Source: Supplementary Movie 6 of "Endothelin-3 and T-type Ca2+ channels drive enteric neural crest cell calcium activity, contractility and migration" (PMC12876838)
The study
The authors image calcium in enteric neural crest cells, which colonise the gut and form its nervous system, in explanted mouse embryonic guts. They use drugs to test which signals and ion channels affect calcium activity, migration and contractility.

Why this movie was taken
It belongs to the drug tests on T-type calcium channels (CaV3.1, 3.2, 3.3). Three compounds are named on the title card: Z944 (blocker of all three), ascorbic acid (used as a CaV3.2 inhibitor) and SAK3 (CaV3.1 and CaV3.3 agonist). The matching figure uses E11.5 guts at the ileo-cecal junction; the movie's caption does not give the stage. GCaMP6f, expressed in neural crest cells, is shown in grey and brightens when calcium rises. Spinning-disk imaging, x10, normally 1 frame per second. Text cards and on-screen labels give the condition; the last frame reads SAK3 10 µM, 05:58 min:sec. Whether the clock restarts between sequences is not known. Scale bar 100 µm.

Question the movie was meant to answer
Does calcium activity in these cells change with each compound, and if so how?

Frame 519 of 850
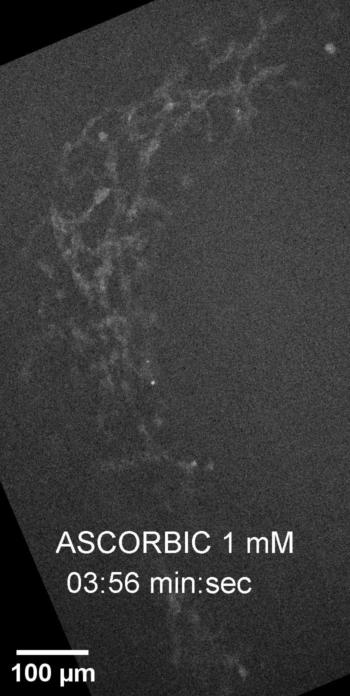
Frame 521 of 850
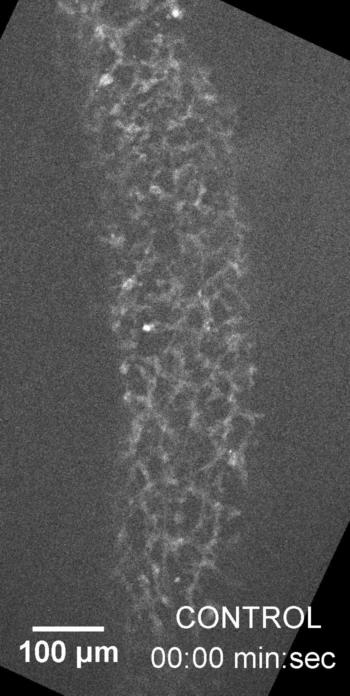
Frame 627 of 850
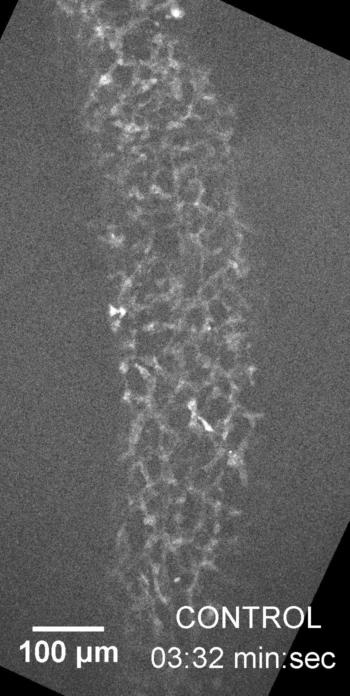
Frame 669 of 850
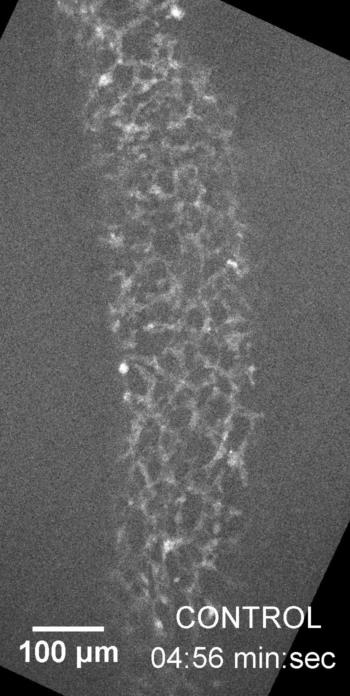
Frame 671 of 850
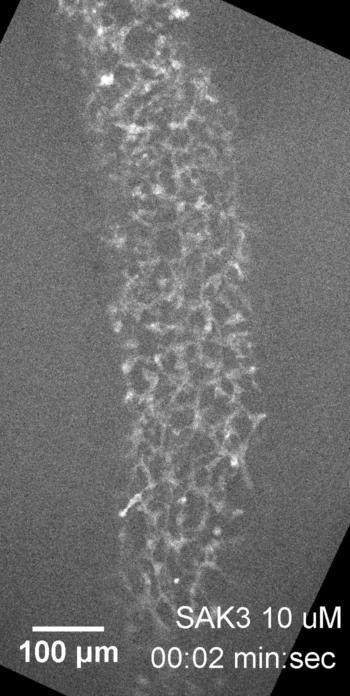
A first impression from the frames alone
A branched process of about 300 µm fills with calcium within one view and retraces the same path minutes later. Seen: the cell fires at 00:40, 02:40 and 04:04, and the same branched course lights at 00:40 and 04:04. Reaching 300 µm in 4 seconds or less needs at least about 75 µm/s if it starts at one point. Established knowledge: many intracellular store-release waves are slower than this, whereas propagated depolarisation is much faster. Inference: one cell may already conduct electrical signals over many cell diameters inside a network that otherwise fires locally. It could send long-range signals or guide following crest cells.

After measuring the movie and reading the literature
Early gut nerve cell flashes along its length
In an embryonic mouse gut still being colonised, one cell with a thin branched process about 320 micrometres long twice brightened from its body to its far tip within a single view, along the same path, as an early nerve cell might; what kind of cell it is and what kind of signal it carried were not tested.

Enteric neural crest cells flicker with calcium as they colonise the gut. The source paper describes this as mostly local, single-cell and not neuronal. The first reader noticed one cell in the third gut that seemed to fill a 300 µm branched process twice.

Three tests that the interpretation needs could not be run: staining or sparse labelling of this cell, fast imaging along the process, and TTX or a T-type blocker on it. The paper's bulk tests speak against sodium spikes here: TTX and veratridine changed nothing at the ileo-cecal junction (n = 7 each).

The observation holds, for 1 cell in 1 gut. In 2 control frames (541 and 643) a rod-shaped body, a thin winding line and a terminal spot light together. The two traces are 322.5 and 322.0 µm, a median of one pixel apart. Each predicts the other event far above 116 shifted copies (10.2 grey levels against maxima of 2.2 and 2.8). A third event, 601, lights the path weakly. Body and tip correlate at 0.94, and the correlation map redraws the cell. At 541 brightness does not fall with distance.

Some measurements go the other way. The tip rose in 5 of the 7 control frames in which body or tip rose. One rise spans two samples. In SAK3 the path is incomplete at 709 and 843, and the tip outlasts the body at 711. Short events are common in this gut (30 of 150 last one frame), so brevity does not single this cell out.

The best reading is a young neuron with a long neurite (about 70%). Tuj1 neurites several hundred µm long appear in Movie 2, and published work describes caudal neurites near the wavefront. A second cell in another gut lights a tip 144 µm from its body in 6 of 6 events, though its mid-process barely changed. In Movie 2 no Tuj1 neurite was seen to flash alone.

That the signal is electrical is about even odds. The speed floor of 80 µm/s assumes a start at the body; direction is unknown. A fast calcium wave or coupled cells remain possible. Guidance of crest cells is speculation.

No flash this long was found in 4 other movies, but the screen is weak. The parts of the paper read do not report it; Fig. S10, which shows this drug experiment, was not opened because the call limit was reached. The nearest opened paper, PMC11363105, cites neurites carrying electrical information at E15.5. What remains new is one unstimulated cell lighting along its whole process at about E11.5. The movie's caption does not give the stage.

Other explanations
1) Several cells end to end, coupled by contact, gap junctions or ATP, about 13%. For: the network is a mesh of touching cells and the paper reports rare wave-like events. Against: thin sinuous line with side branches, no other cell body lit along it, same path in both flashes. 2) One cell with a fast calcium wave or store release entering the process (not an electrical spike), about 13% as a non-neuronal cell; also possible within the neuron reading. For: 2-APB and EDTA abolish bulk activity; the path is incomplete at 709 and 843, the tip outlasts the body at 711, body rises before tip at 623-625. Against: no fall-off with distance at 541. 3) Body and a separate distant cell linked by synapse or chance, about 2%. Against: continuous line and r = 0.94. 4) Artefact, about 1%. Against: no duplicated frames in the segment, path repeated 204 s apart, shifted-path null. 5) An axon of extrinsic origin passing through: not excluded without staining, but a bright rod-shaped body sits at one end.

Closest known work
Nearest: PMC11363105 (opened, passages). Same: GCaMP6f in neural crest from E11.5, activity TTX-resistant at E11.5; it cites Hao 2020 for neurites transmitting electrical information at E15.5 on luminal stimulation. Differs: no spontaneous flash along a whole neurite at E11.5 in the passages read. PMC4370736 (opened, passages): several Nav genes expressed by crest cells at E11.5; states that embryonic enteric neurons can fire action potentials and extend caudal neurites; no calcium imaging along a neurite in those passages. PMC4101823 (opened, passages): neuron-like cells within 100 µm of the wavefront with a single persistent caudal neurite; no activity. PMC12876838 (source, opened): bulk activity. Hao 2012 and Hao 2017 are known here only through citations. Left as new: calcium rising along a whole ~320 µm process of one unstimulated cell in a gut of about E11.5, shown in one cell.

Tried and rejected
Full-rate copy of Movie 6 (2 s frames): not available. Automatic line detectors found 541 and 643 but merged neighbouring cells and drift elsewhere, so their ranks are not used. Correlation-footprint screen: underestimates the known cell, so negatives are weak. Frames 637, 659 and 747 looked like extra events on the path but belong to other cells. In Movie 2 the rise on Tuj1 pixels near 298-301 is a multicellular wave, not an axonal flash; no Tuj1 neurite was seen to flash alone, which is against the neuronal reading, though the test is coarse. Short duration as proof of a spike: dropped, because 30 of 150 events in this gut last one decoded frame and some events of both process-bearing cells span two. My earlier wording 'three full events' and 'no partial filling' is withdrawn.

